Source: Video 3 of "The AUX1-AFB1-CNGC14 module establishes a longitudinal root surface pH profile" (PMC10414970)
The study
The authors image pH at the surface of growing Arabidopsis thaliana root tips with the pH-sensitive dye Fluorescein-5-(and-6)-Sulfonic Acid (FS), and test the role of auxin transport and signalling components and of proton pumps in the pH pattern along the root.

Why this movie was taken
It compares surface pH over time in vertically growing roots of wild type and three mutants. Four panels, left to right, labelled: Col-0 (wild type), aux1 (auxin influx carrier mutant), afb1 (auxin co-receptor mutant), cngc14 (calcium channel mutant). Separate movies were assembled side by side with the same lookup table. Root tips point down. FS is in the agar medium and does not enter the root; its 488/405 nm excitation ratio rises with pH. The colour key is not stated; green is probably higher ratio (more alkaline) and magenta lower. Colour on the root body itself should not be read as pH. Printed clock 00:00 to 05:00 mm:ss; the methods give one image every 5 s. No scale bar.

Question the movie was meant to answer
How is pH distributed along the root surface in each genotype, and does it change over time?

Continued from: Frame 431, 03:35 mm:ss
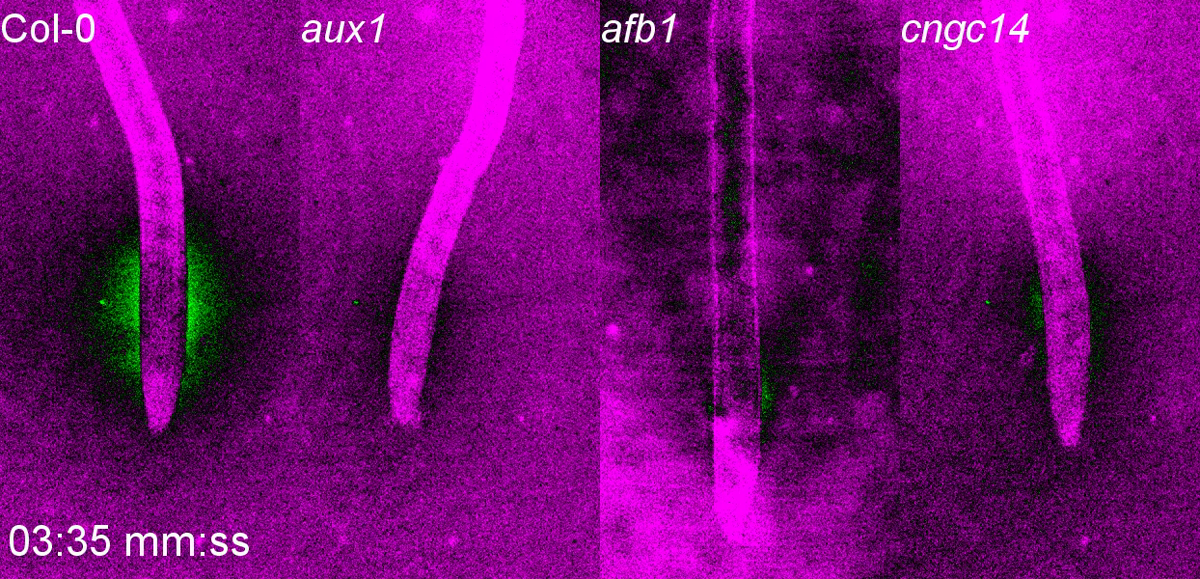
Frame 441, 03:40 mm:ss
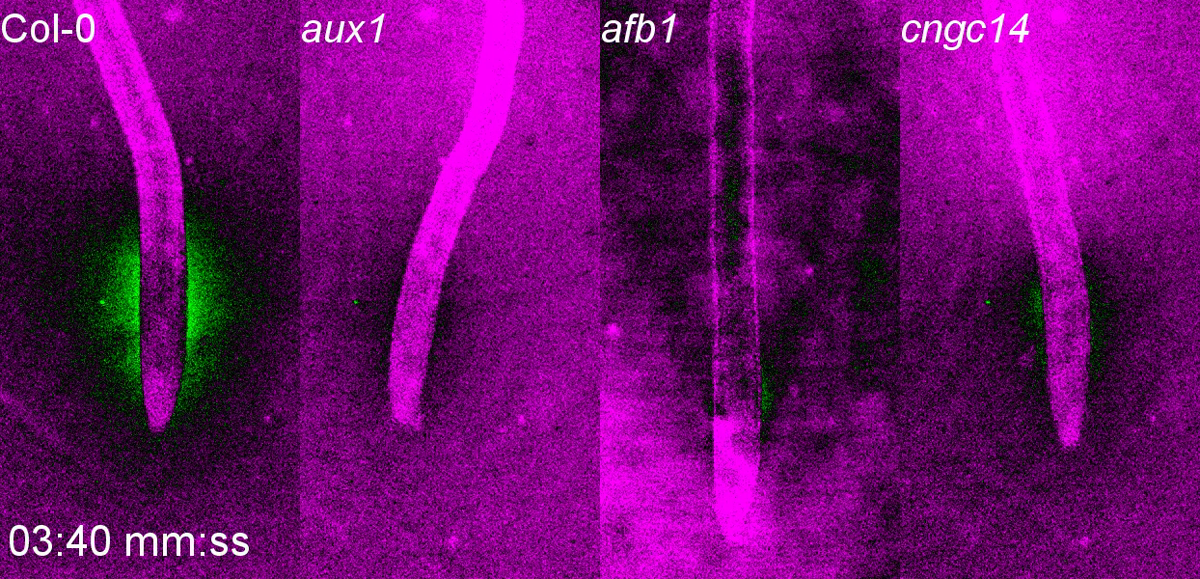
The wild-type root still takes up net protons beside its late meristem and transition zone, and this interval gives little reason to infer a faster flux. The FS domain reaches farther into the agar on both flanks by 03:40, but the ratio also rises around and beyond the tip and in the dye-free root interior. Five seconds is probably too short for a new surface flux to spread through several root widths of agar, so most of this widening is better read as shared signal fluctuation. The alkaline zone itself stays in the same place along the root.

In *cngc14*, a faint rim shows again on the flank that had faded, while the other remains somewhat brighter. The ratio in its distant agar and root interior rises in the same step, and contrast hardly changes on either flank, so this is better visibility of a weak two-sided alkalinization rather than a new flux. The *afb1* strip dims slightly but stays against the same flank, and *aux1* still builds no clear domain.

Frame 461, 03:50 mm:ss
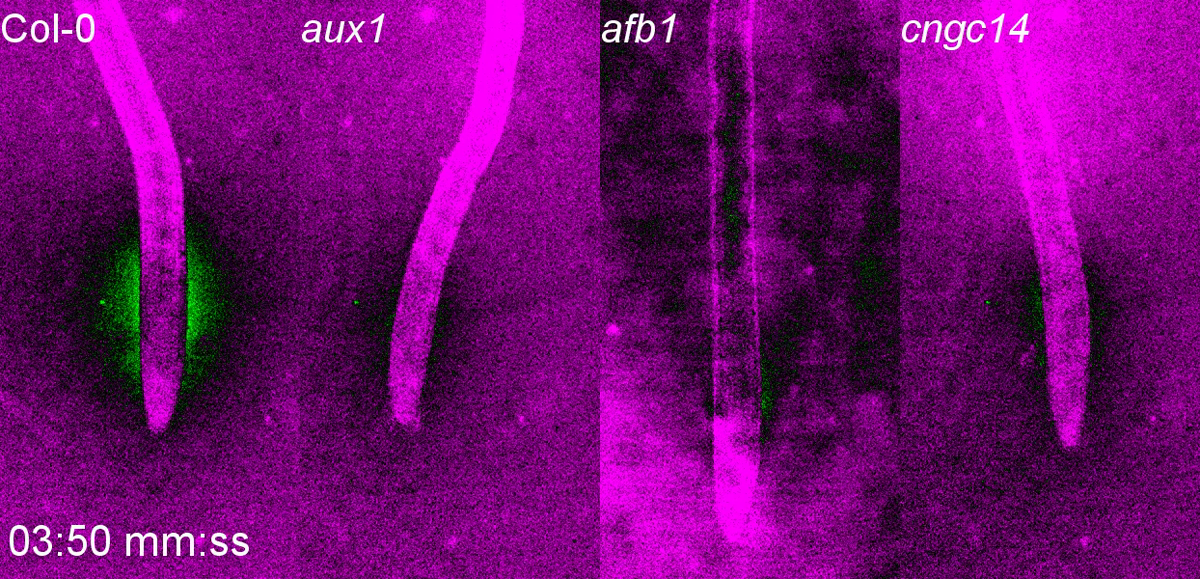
The wild-type root probably keeps drawing in protons at the same rate, although its FS domain narrows on both flanks. The domain is still broad at 03:45 and contracts by 03:50, largely undoing the widening seen at 03:40. A drop in uptake should act first at the root surface and reach the outer agar later by diffusion. Instead, the fringe, the agar beyond the tip and the dye-free root interior all shift toward lower ratio within five seconds, which again points to shared signal fluctuation. The strongest alkalinity stays against the late meristem and transition zone, so the position of the proton sink is unchanged.

The *cngc14* rim thins and is now mainly on one flank, with the other barely detectable, so its two-sided signal sits near the detection limit. The *afb1* strip persists on its usual flank without clear net change. The *aux1* root still shows only its narrow intermediate band.

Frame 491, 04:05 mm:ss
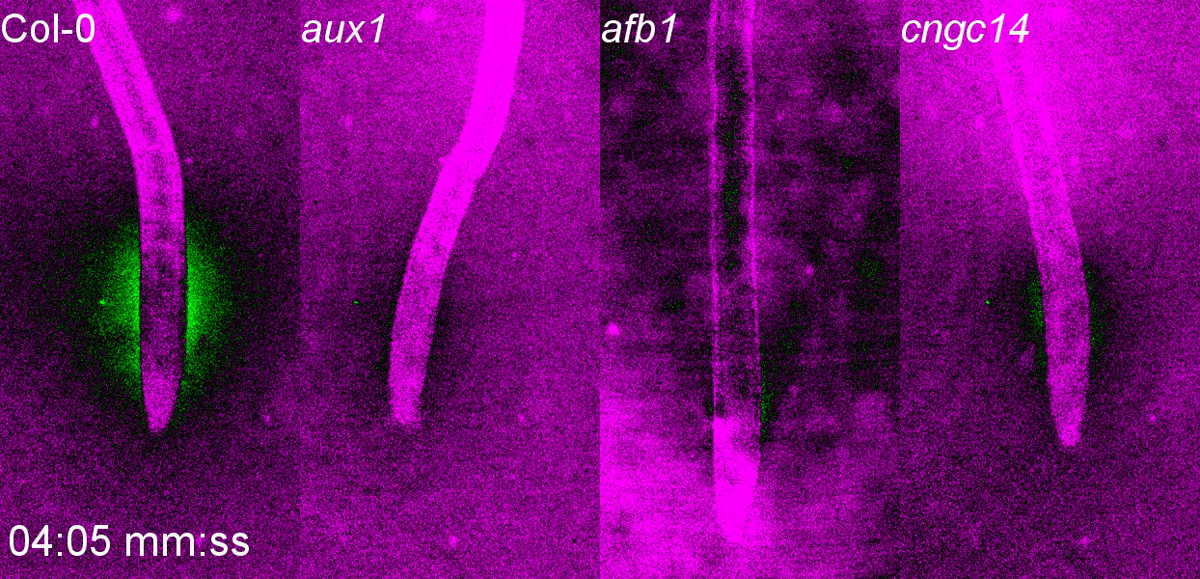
The wild-type root most likely keeps a near-steady net proton uptake beside its late meristem and transition zone. The FS domain changes little through 04:00, then strengthens and spreads on both flanks in a single 5 s step. The agar around and beyond the tip and the dye-free root interior shift toward higher ratio in the same step, so this repeats the shared fluctuation of 03:40 and does not show a faster flux. The strongest alkalinity stays at the same developmental zone.

The *cngc14* root shows its faint rim on both flanks at 03:55, then mainly on the flank favoured at 03:50, where it is slightly stronger by 04:05 with only a trace opposite. Weak residual alkalinization remains likely, but its sidedness is still unsettled. The *afb1* strip broadens at 04:00 and shrinks by 04:05 as distant agar patches fade too, so only its persistence on that flank is informative. The narrow intermediate band beside *aux1* weakens slightly, leaving its evidence for residual uptake marginal.

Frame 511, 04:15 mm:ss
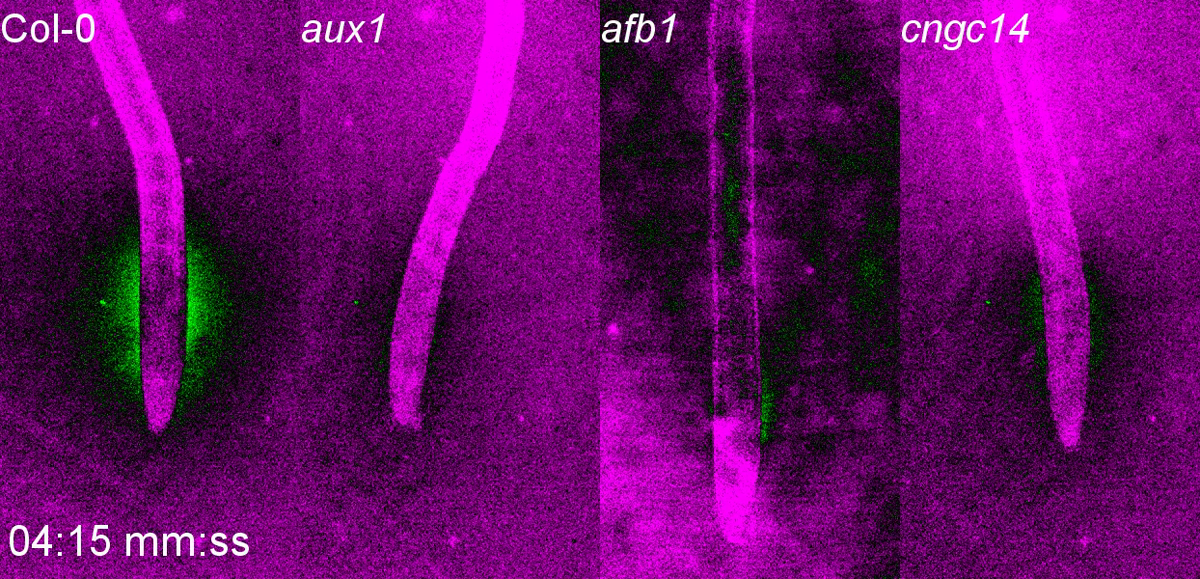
The wild-type root keeps its net proton sink beside the late meristem and transition zone, with no sign of a lasting change in flux over these 10 s. The FS domain stays broad through 04:10, then its fringe draws in by 04:15 while the ratio also falls beyond the tip and in the dye-free root interior. That reverses most of the step seen at 04:05 and confirms it was shared fluctuation, with the strongest alkalinity still touching the same surface.

The *afb1* strip brightens on its usual flank at 04:15, but distant agar and the older root's interior rise with it, so most of the gain is shared signal and any rise in proton uptake is small. The *cngc14* rim becomes visible on both flanks again by 04:15, having favoured one side at 04:05. Its agar and root interior brighten too while contrast hardly changes, so weak alkalinization probably persists on both sides and detection limits explain the small changes of side since 03:50. The *aux1* root still builds no clear domain, so the contrast with wild type holds.

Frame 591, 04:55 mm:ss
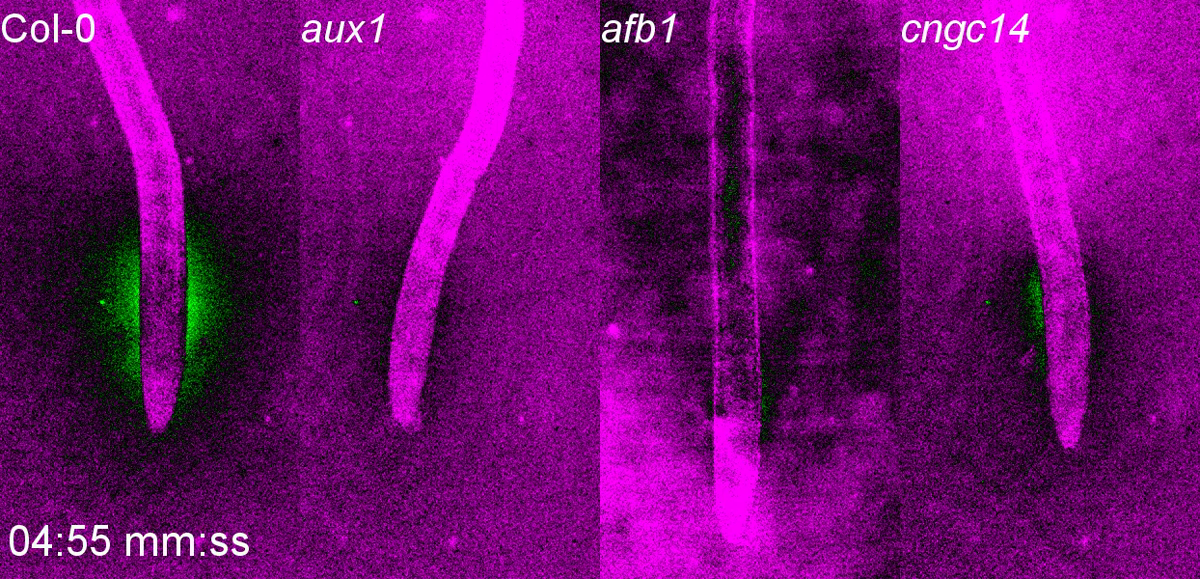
The *cngc14* root starts a second burst of alkalinization, now on the flank opposite the first. The FS rim favours that side from 04:25, changes little in contrast until about 04:35, then climbs by about half to 04:55, while the opposite flank loses about a fifth. Distant agar and the root interior do not follow, and the gain is greatest at the root surface and fades within about a root width, so net proton uptake has probably risen on that side. A difference in auxin supply or H+-ATPase activity between the sides is a possible cause that this movie does not report.

The *afb1* strip strengthens slightly against nearby agar at 04:20-04:30 on its usual flank, eases again, then falls to a trace by 04:55. Distant agar and the dye-free root interior fall with it, so shared signal fluctuation rather than lost proton uptake is the likely cause of that last dip. The dip does show how marginal the evidence for residual alkalinization is here.

Wild type holds its strong two-sided domain at the same zone, with one flank somewhat weaker relative to distant agar and the other unchanged, and *aux1* still builds none.

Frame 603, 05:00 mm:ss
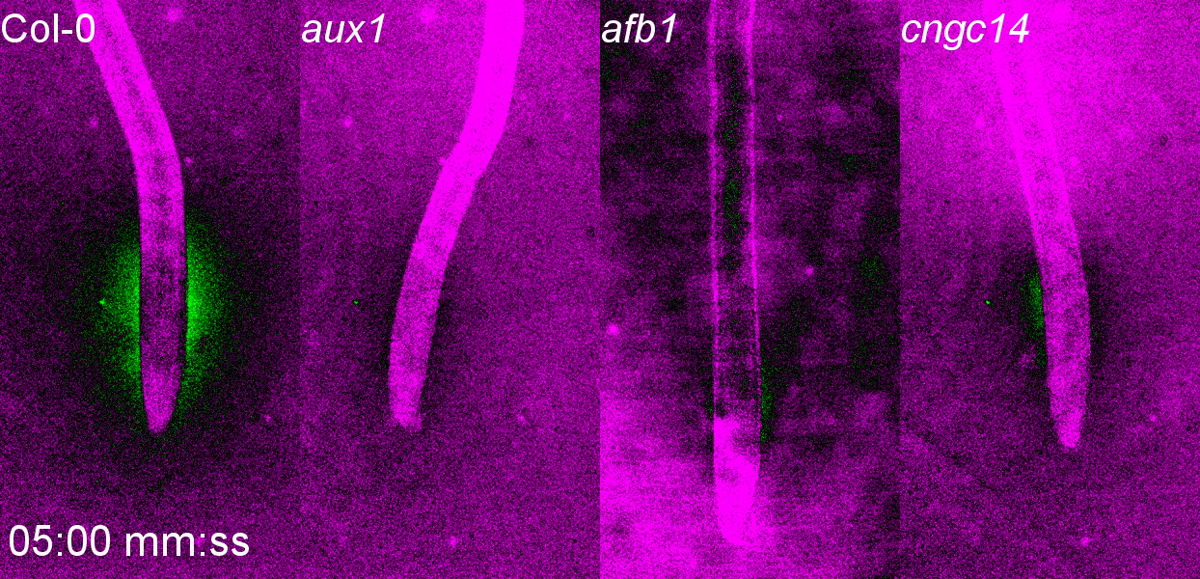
The *afb1* root shows its weak alkaline strip again on the usual meristem flank, so its near-disappearance at 04:55 was not a lasting loss of proton uptake. Agar at the same level rises in the same 5 s step, which again marks the swing as largely shared signal fluctuation. The *cngc14* rim shrinks, partly because the agar around the tip also shifts toward lower ratio and partly because its second burst may have begun to ease. It stays on one flank with only a trace opposite.

The wild-type root holds its strong two-sided domain beside the late meristem and transition zone. Its position is stable over five minutes, but its strength is not quite steady: relative to distant agar one flank has lost more than a quarter of its contrast since 00:00 and the other about a tenth, gradually and mostly after the first minute. Distant agar shows no such decline, so dye bleaching is an unlikely cause, and net proton uptake has probably eased, more on one side. The *aux1* root never builds a comparable domain, *afb1* keeps only a weak one, and *cngc14* a weak rim broken by one-sided bursts. This fits auxin influx and rapid auxin signalling sustaining most surface alkalinization, although one root per genotype, and the uneven *afb1* background, limit the comparison.

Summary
Root surface pH reflects the balance between proton export, largely by H+-ATPases, and proton uptake. In other work, AUX1 carries auxin in with protons, while AFB1 and CNGC14 support rapid auxin responses with membrane depolarization, proton influx and calcium entry (PMC5862985, PMC10264606). From 00:00 to 05:00 the wild-type root kept a strong alkaline FS domain on both flanks of its probable late meristem and transition zone, fading outward as expected for a surface proton sink with diffusion. Its rapid pulsing, as at 03:40-03:50 and 04:05-04:15, was shared with distant agar and the dye-free root interior, so changing flux was probably not the cause. Beneath it, contrast with distant agar fell gradually, by more than a quarter on one flank and about a tenth on the other. The *aux1* root never built a comparable domain. The *afb1* root kept a weak strip mainly on one flank. The *cngc14* root kept a thin rim, interrupted by real local change: both flanks rose from about 01:50, one roughly doubled its contrast by 02:35 and faded by 03:35, and the opposite flank rose from 04:35 to 04:55.

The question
The movie answers this partly. The spatial pattern is clear for wild type: alkaline flanks centred roughly three root widths behind the tip, with lower ratio farther shootward and beyond the tip, at 00:00, 02:30 and 05:00 alike. The same frames show almost no domain in *aux1*, a weak one in *afb1*, and a rim of variable strength in *cngc14*. Over time, wild type holds its position and weakens slowly, while *cngc14* shows one-sided bursts lasting from tens of seconds to more than a minute. The contrast fits a need for auxin influx and rapid auxin signalling. It cannot establish how strong each defect is, or rank the mutants: there is one root per genotype, background level differs between panels, and the ratio is uncalibrated with an inferred colour key. Against its own agar, the intermediate band beside *aux1* is about as strong as the quiet *cngc14* rim.

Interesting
The *afb1* and *cngc14* signals lie about as far behind the tip as the wild-type domain. These mutants may lose the usual strength of proton uptake but keep its position, set perhaps by cell identity or AUX1 distribution. Confidence is moderate for *cngc14* and low for *afb1*. Calibrated ratio profiles from many roots, with zone markers and *aux1* double mutants, would test it.

The *cngc14* bursts occur on one flank at 02:30 and the other at 04:55. They are strongest at the root surface, and the first lingers farther out as it fades at the surface, so a local change in proton flux is likely. Auxin-triggered proton influx was absent in *cngc14* root hairs (PMC5862985), so another route, or a drop in H+-ATPase export, may be involved. CNGC14 might help steady the two sides, but the wild-type root in the study's Video 2 also changes unevenly between flanks over about 50 min, so unsteadiness is not special to the mutant. Confidence is high that the bursts are local and low on their cause. Longer recordings of many roots with auxin and calcium reporters would separate these.

The Col-0, *aux1* and *cngc14* tips all advance by roughly a tenth of a root width past specks fixed in the field, so growth continues without a strong alkaline domain. Confidence is moderate for growth and low for any link to pH. Tracking both for an hour, including roots with inhibited H+-ATPases, would show whether they are coupled.

